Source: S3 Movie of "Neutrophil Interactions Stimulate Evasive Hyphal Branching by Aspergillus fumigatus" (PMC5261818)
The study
The authors grow hyphae of the mould Aspergillus fumigatus along parallel channels of a microfluidic device, add human blood cells or plasma fractions, and follow how the hyphae grow.

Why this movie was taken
It belongs to tests of plasma fractions with or without platelets. Here hyphae grow towards a chamber filled with human platelet-rich plasma; the caption mentions no neutrophils. The fungus is strain 293 carrying a cytosolic fluorescent protein (EGFP in most experiments), but the frames look essentially grey, transmitted light. Platelets were stained with calcein according to the methods; whether that signal is shown is unsure. Layout: one field with nine horizontal channels (10 µm wide, 675 µm long), each with seven round 50 µm chambers. The channels join the fungal growth chamber (probably left) to the outer loading channel (probably the wide area on the right). 10x lens, 37 °C. Printed clock 0 to 500 min, 101 frames, so about 5 min apart. Scale bar 200 µm.

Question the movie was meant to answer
How do the hyphae grow and what shape do they take over time near platelet-rich plasma, and does the plasma-filled chamber itself change in appearance?

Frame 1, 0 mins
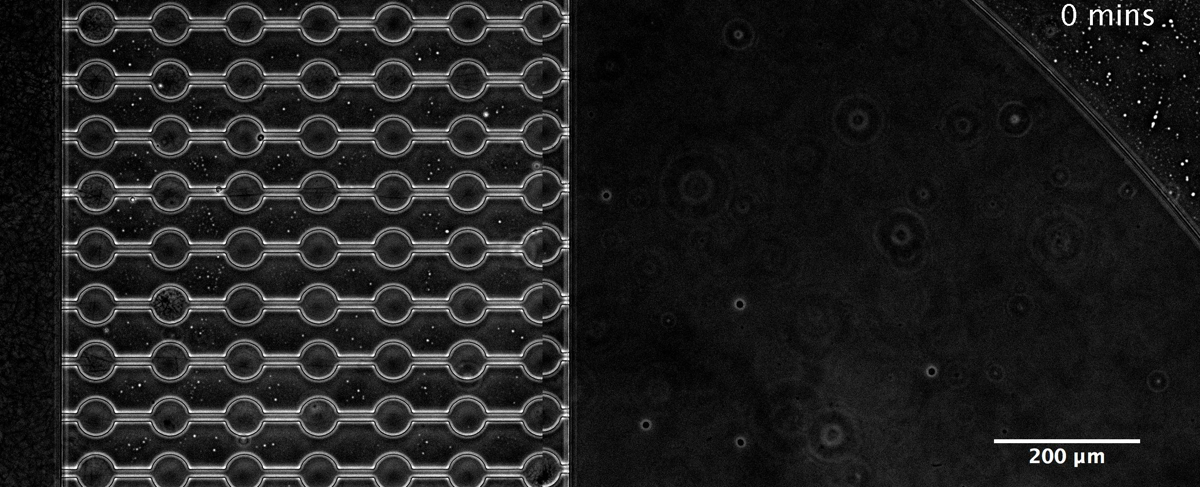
The system is a filamentous mould advancing toward human plasma. An Aspergillus hypha is a walled tube that lengthens only at its tip, where turgor pressure pushes and secretory vesicles carried along the cytoskeleton deliver membrane and wall-building enzymes; branches behind the tip set up new growing points. Each narrow channel can confine a few hyphae, and each round chamber gives them room to turn and branch. Platelet-rich plasma adds platelets, clotting factors such as fibrinogen, complement and antibodies. In other work, a polysaccharide secreted by A. fumigatus activates human platelets and draws complement onto them (PMC7573070), so the experiment can ask whether plasma alters hyphal extension and branching, and whether the fungus in turn changes the plasma, perhaps by clotting it.

At time zero no hypha can be recognised, so the fungus is probably still outside the field. The growth chamber shows only a fine, even mesh, and several round chambers hold faint threads, one of them a coarse speckle; none has a growing tip or a continuous strand linking it to the growth chamber, so they are probably surface texture or trapped material rather than mycelium. The plasma looks largely uniform, with no fibres. Scattered small bodies lie in it at several depths, but single platelets, 2–3 µm across, would be hard to identify at this magnification.

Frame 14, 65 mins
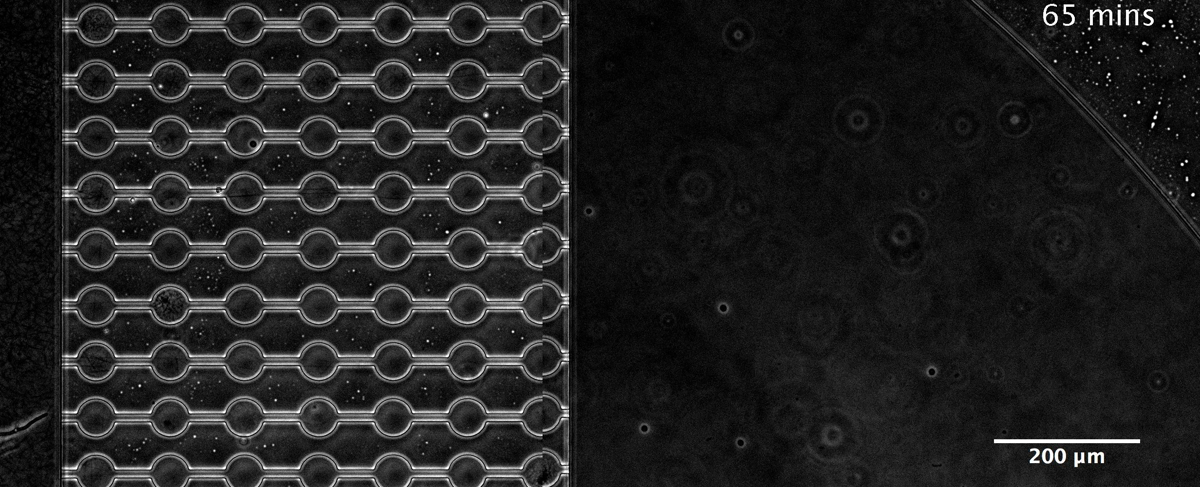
The first convincing hypha now reaches the channel array, growing through the fungal chamber toward the second-lowest channel. It is absent from view at 45 minutes, visible at 55, and by 65 its tip has advanced roughly 30 µm, to just short of the channel entrances. That is about 3 µm per minute, the steady polarised extension expected of a well-fed tip at 37 °C. A second strand may run beside it, but branching cannot be confirmed.

The fine mesh, thin threads and speckled chamber have not changed in 65 minutes, as inert texture would not, and the channels are still free of hyphae.

The plasma shows no fibres or aggregates. A few small bodies drift slowly while others stay put, which suggests that at least part of it is still liquid. Any fungal effect on it would have to act at a distance, through diffusing products.

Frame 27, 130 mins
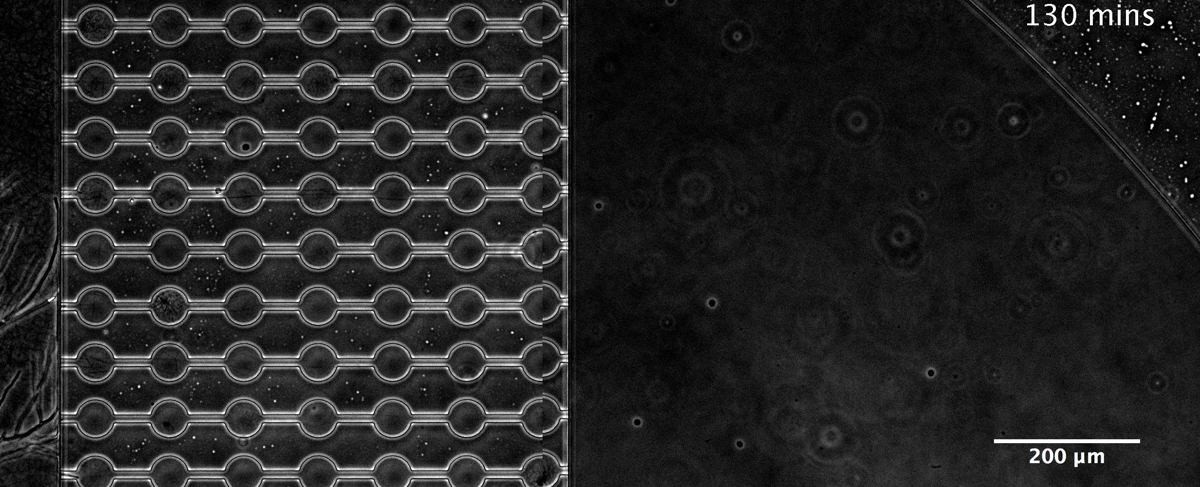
The fungus is now building a branched front at the channel array, and its leading tips turn along the wall instead of entering. The first hypha meets the wall at about 70–75 minutes, just beside the second-lowest entrance, then bends and follows it past the next entrance. A second hypha, arriving farther along, makes the same turn by 120 minutes. Both keep extending at about 3 µm per minute, so the wall redirects growth without stalling it. This looks like contact guidance: the tip's growth machinery probably shifts sideways where the wall blocks it. Any attraction to plasma is evidently not strong enough to steer these two leaders into the openings.

Branching, uncertain before, is now clear. Side branches leave the first hypha from about 85 minutes and the second later, multiplying the growing tips. One branch has just reached the wall near the sixth channel. The first entry has also happened: in the lowest channel, number nine, a tip appears in the entrance at about 125 minutes and reaches the mouth of the first chamber by 130. Its parent strands lie out of focus, so whether it is a leader or a branch cannot be told.

The plasma still shows no fibres or aggregates, and small bodies still drift slowly, so at least part of it remains liquid.

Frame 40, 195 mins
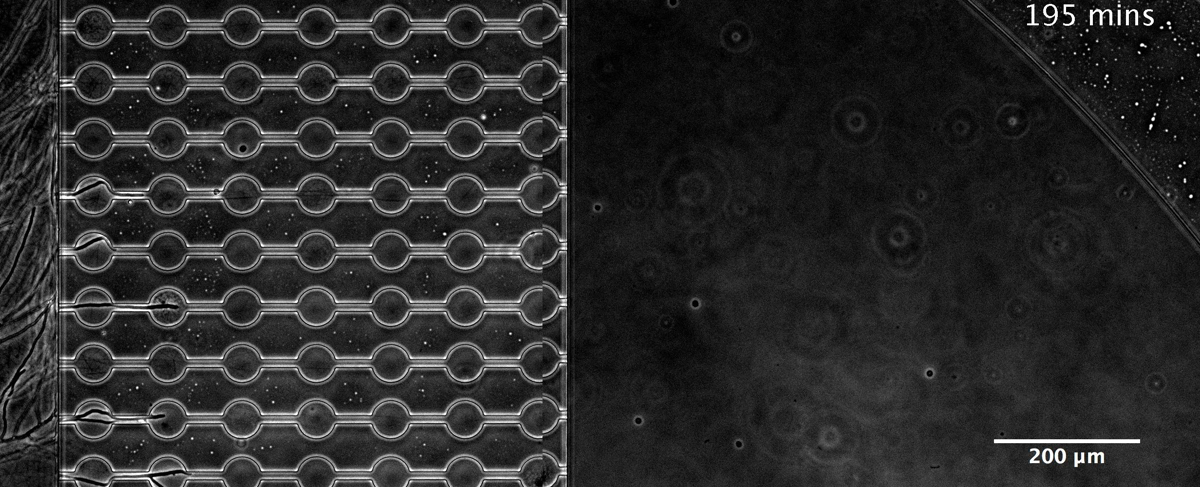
The fungus has now invaded the array, with hyphae in six of the nine channels. After channel nine, channels six and eight are entered at about 135 minutes, four at 145 to 150, five by about 165 to 170, and two has only just been entered at 190. At channel four, the leading tip continues along the wall past the opening while a side growth enters behind it. This looks like lateral branching exploiting the gap, so leaders that miss an opening can still supply a tip to it. Whether plasma cues promote such branches is unknown; chance encounter would suffice, and channels one, three and seven stay empty.

Inside, confinement guides extension. In channels four and five, tips cross the first chamber obliquely, strike its side and bend toward the exit; channel six's hypha runs nearly straight. It advances about 2.5 µm per minute, even into the textured second chamber, which evidently does not block it. Channel eight holds two strands, probably from branching.

The plasma chamber remains without fibres or aggregates, and a few bodies still drift slowly.

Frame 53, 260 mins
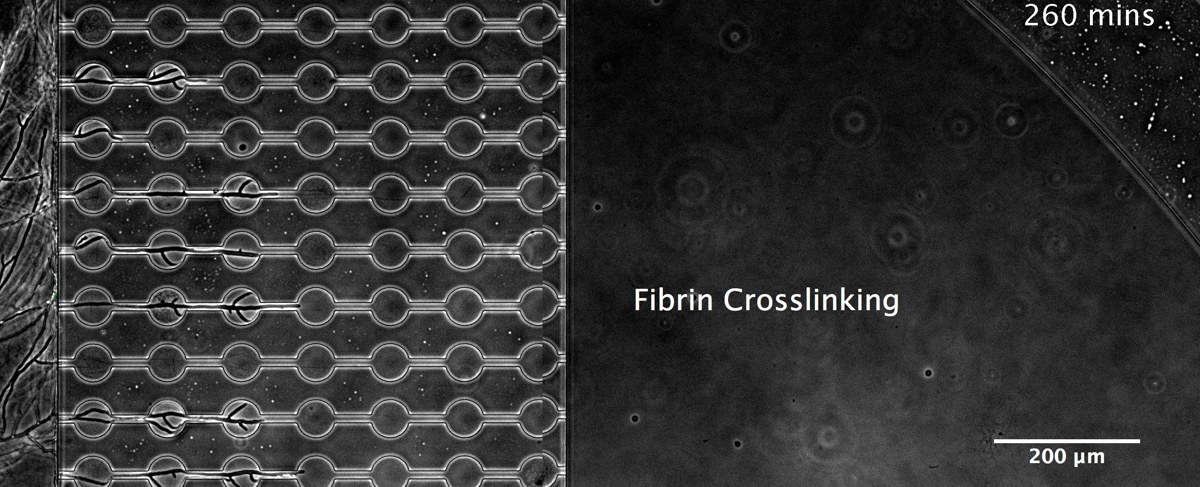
The plasma is just beginning to clot while the fungus still advances at full speed. Fine dark fibres appear at one spot deep in the plasma chamber, doubtful at 255 minutes and clear at 260, as the authors' label announces fibrin crosslinking: thrombin would convert fibrinogen to fibrin and factor XIIIa would bond the strands, though bonding itself is not visible. Small bodies have barely moved since about 205 minutes, which fits gelation or slackening flow; the general brightening is probably only lighting. The leading tips are still about 360 µm short of the plasma chamber, and the first fibres lie several hundred micrometres beyond its edge, so contact cannot be the trigger; diffusing fungal products, surface activation or spontaneous clotting could be.

Hyphae now occupy eight of the nine channels. Channel three is entered at about 220 to 225 minutes, and channel seven at about 255 by a side branch growing straight in from a hypha beside the array. Established leaders extend roughly 2–3 µm per minute, much as before. Branches appear mainly in the second and third chambers, for example in channel six by 205 and 240 minutes, while the narrow segments mostly carry one or a few strands. Confinement probably suppresses side branches there, or keeps them pressed against the parent.

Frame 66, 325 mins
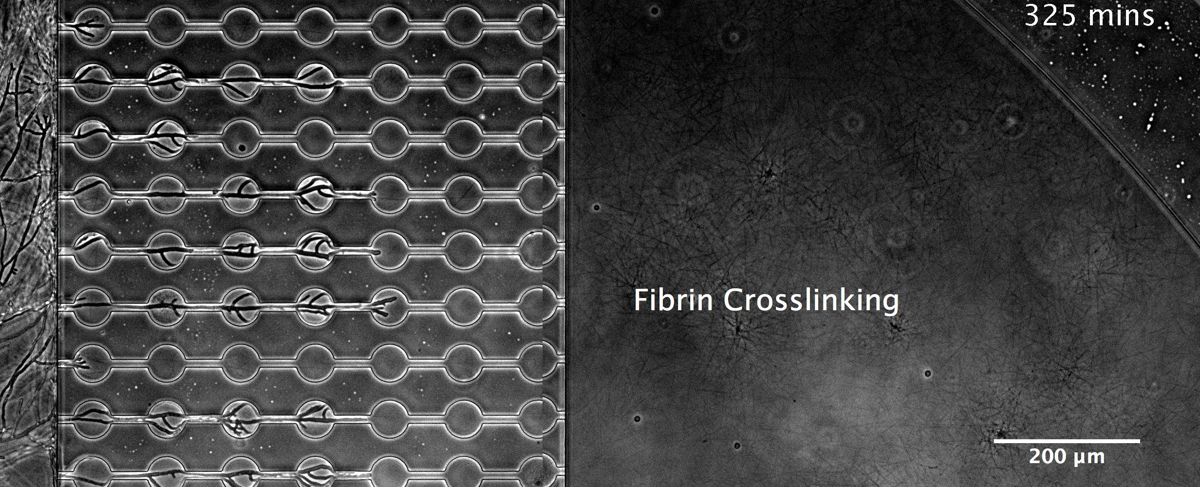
The plasma is now clotting throughout: a fibre network, consistent with the labelled fibrin, spreads across its chamber. The first patch, deep in the chamber, enlarges by 270 minutes; separate star-shaped foci appear between about 270 and 290, and radiating fibres fill the space between them, reaching the plasma next to the upper channel mouths at about 315–325. Thrombin probably exposes fibrinogen's binding sites so that it polymerises. In other platelet-containing plasma, clotting starts on activated platelets and leaves dense fibrin around them (PMC12283144), so platelet clusters may be the foci, but they cannot be identified here. Clotting runs toward the fungus rather than away from it, and the nearest tips are still about 240 µm off at 325 minutes, so a local fungal trigger looks less likely; soluble fungal products or spontaneous activation remain possible.

The hyphae no longer behave alike. Channels two and five still lead at 2.6–2.9 µm per minute, four, six and eight hold about 2, but channel nine drops to about 1.5. Channel one, entered at about 265, and channel seven creep at under 1 µm per minute and split into several tips as they enter the first chamber, by 295 and 315 minutes. Early leaders crossed that same chamber shape with few branches, so confinement alone does not set branching. All nine channels are now occupied. Channel six's leader forks as it enters the fifth chamber.

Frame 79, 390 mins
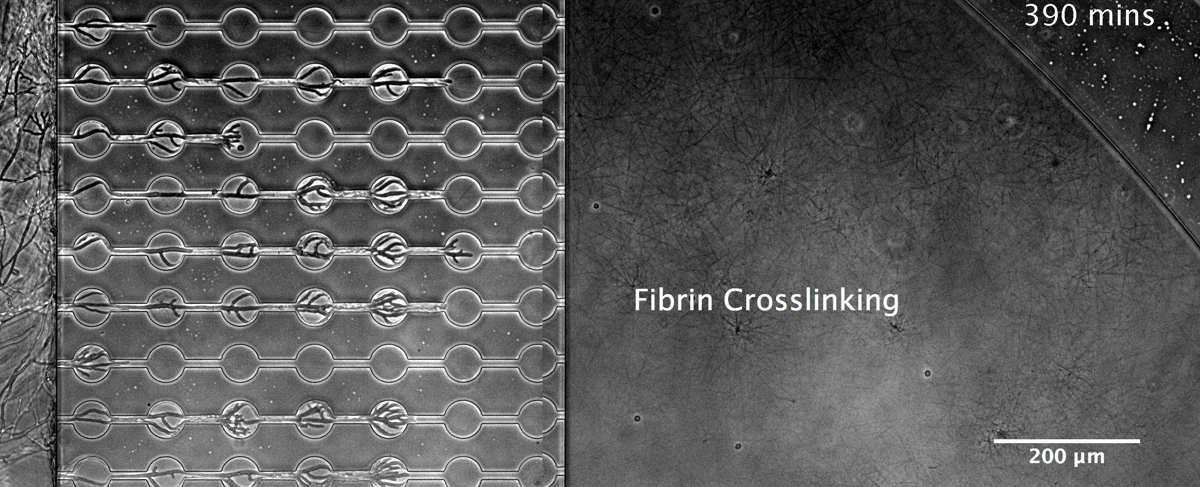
The hyphae now branch in dense bursts as they enter chambers, and most fronts are slowing. In channels four and five, tips split at the mouth of the fifth chamber by 335 minutes and fill it with a fan of branches by 360; channel five does it again in the sixth chamber at 390. Channels one and seven complete their fans in the first chamber, and channel three splits into many tips in its third. Because bursts strike chambers at every distance from the plasma at about the same time, timing seems to matter more than place, perhaps through diffusing plasma products or fungal age.

Channels two and five still average about 2 µm per minute, but channels four and six slow to roughly 1.2–1.4 and channels three, eight and nine to about 1; channel six's leader is overtaken. Channel seven's front averages under 1 µm per minute, although a few tips have left its crowded first chamber by about 370. Splitting the vesicle supply among many tips could slow leaders: in this study's tip-trap experiments without plasma, repeated branching was reported to reduce extension speed and hyphal width.

The fibrin-like network thickens until about 345–360 minutes, then largely holds its pattern around fixed foci, as a set gel would. The nearest tip is still about 140 µm away.

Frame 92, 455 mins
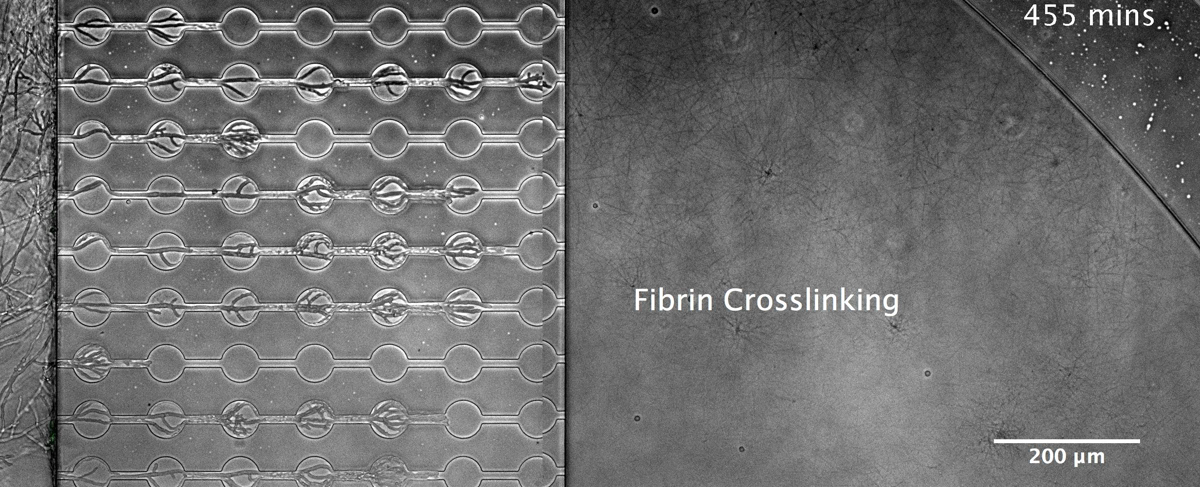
The fungus still advances, but most channels have slowed sharply while one front keeps its pace. Channel two's front averages about 2 µm per minute even though it branches through the sixth chamber by 420 minutes; it reaches the seventh by 445 and branches again by 455, only about 20–30 µm from the plasma. Channel one, far behind, makes about 1.3, and the fronts in the other seven channels average below 1 µm per minute. Branching bursts therefore do not always slow a front, so sharing of vesicles among tips cannot be the whole explanation. Proximity to plasma alone does not explain the slowing either. Crowded tips may obstruct one another at narrow exits, or compete for nutrients and oxygen.

Channel seven's tips spend the whole interval creeping through the narrow segment after their packed first chamber and only reach the second by 455. In channel six, a follower strand grows into the second chamber behind the leaders, so older segments are still being colonised.

The fibrin-like network keeps its foci in place, as a stable clot would; its fainter look coincides with a general contrast loss and does not show lysis.

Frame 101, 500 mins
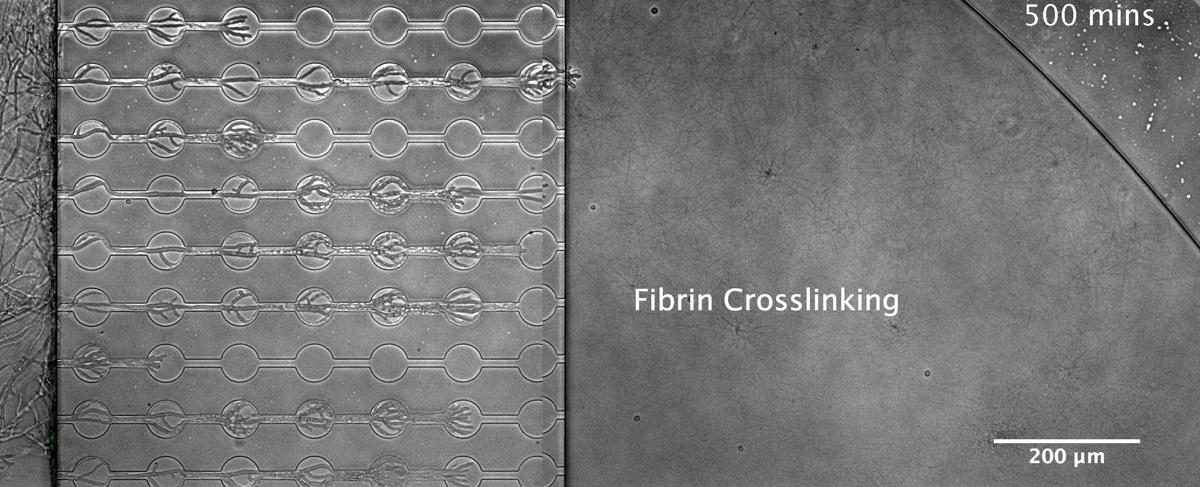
The fungus has breached the plasma chamber. Channel two's front packs the seventh chamber with branches, emerges by about 490 minutes and splays into short tips roughly 20 µm inside by 500. Because the fibrin-like network began to form almost four hours earlier, and had reached this side of the chamber well over two hours earlier, hyphal contact did not start it. The foci stay put as contrast fades, with no visible tearing or clearing around the invading tips, though ten minutes inside is short for digestion to show.

Channel two now averages only about 1 µm per minute, so crowding in a packed chamber may slow even the fastest front. Channel four does the reverse: a few slender tips leave its bushy front and reach the seventh chamber by 500, averaging about 2 µm per minute. Slowing is therefore not permanent, and probably some tips regain apical dominance.

Channel one fans out in its third chamber by 490, and channel eight in its sixth. Such bursts so far from the plasma argue against proximity as a requirement; a diffusing signal, colony age or chamber entry remain possible, and no plasma-free control is shown.

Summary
*Aspergillus* hyphae extend by polarised tip growth, and their branches create further growing points. The first tip reached the channel wall at about 70–75 minutes and turned along it. By 130 minutes a hypha had entered the lowest channel; at least one later entry was probably a side branch, and all nine channels were occupied by about 270. Early fronts advanced about 2–3 µm per minute and branched sparingly, mostly in chambers. From about 295–335 minutes, advancing tips split into dense fans, first in late entrants and then in leaders, and most fronts slowed, some below 1 µm per minute. Channel two's front reached the plasma chamber by about 490 minutes and had splayed roughly 20 µm into it by 500.

The plasma first appeared fluid, with slowly drifting bodies that nearly stopped after 205 minutes. Fibres consistent with fibrin appeared deep in the chamber at 255–260, spread from star-shaped foci, neared the upper channel mouths at about 315–325, and largely set by 345–360. Thrombin-driven fibrinogen polymerisation is the probable process. Fibres first appeared while the nearest tip was about 360 µm short of the plasma chamber, and the network persisted without visible lysis.

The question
The movie answers the descriptive question clearly. Hyphae change from slender, sparsely branched leaders (260 minutes) to bushy fronts (390 and 500 minutes), with uneven slowing, yet growth never stops everywhere. The plasma chamber also changes, from no visible fibres (0–250) to a first patch (260) and a stable fibre network (325–500).

It answers the causal question only partly. Slowing and dense branching begin within about an hour of clotting onset, but without a matched plasma-free or fungus-free control I cannot say that plasma drives branching or that the fungus triggers clotting. In the study's tip-trap movie, whose caption mentions no plasma, leaders cross plain chambers before the obstacle mostly unbranched, but it lasts only 155 minutes and colony age is not matched. Contact is excluded as the trigger for clotting. Fibrin identity rests on the label and morphology, crosslinking is not directly visible, and the platelets' role remains unresolved.

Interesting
1. The branching switch seems to belong to growing tips. Late entrants fan out even in first chambers, whereas segments laid down early stay comparatively sparse. A diffusing plasma product or colony age could reset tip polarity. I am confident in the pattern, not its cause. Delayed entry with and without plasma or a thrombin inhibitor, plus labelled polarisome proteins, would test this.

2. Fibres radiate from a few fixed foci deep in the plasma, and the network spreads toward the channel mouths, not from them. Platelet clusters may nucleate them, as activated platelets do in other plasma clots (PMC12283144), or surface defects may. I am confident of the foci and the direction, unsure of their nature. Labelled fibrinogen and platelets, in platelet-depleted and fungus-free chambers, would distinguish these.

3. A bushy front can resume directed growth: in channel four, slender tips leave the sixth chamber and reach the seventh by 500 minutes. Some tips probably regain apical dominance, though the narrow exit may simply select aligned ones; I am moderately sure. Tracking Spitzenkörper vesicles across different exit widths would separate these.

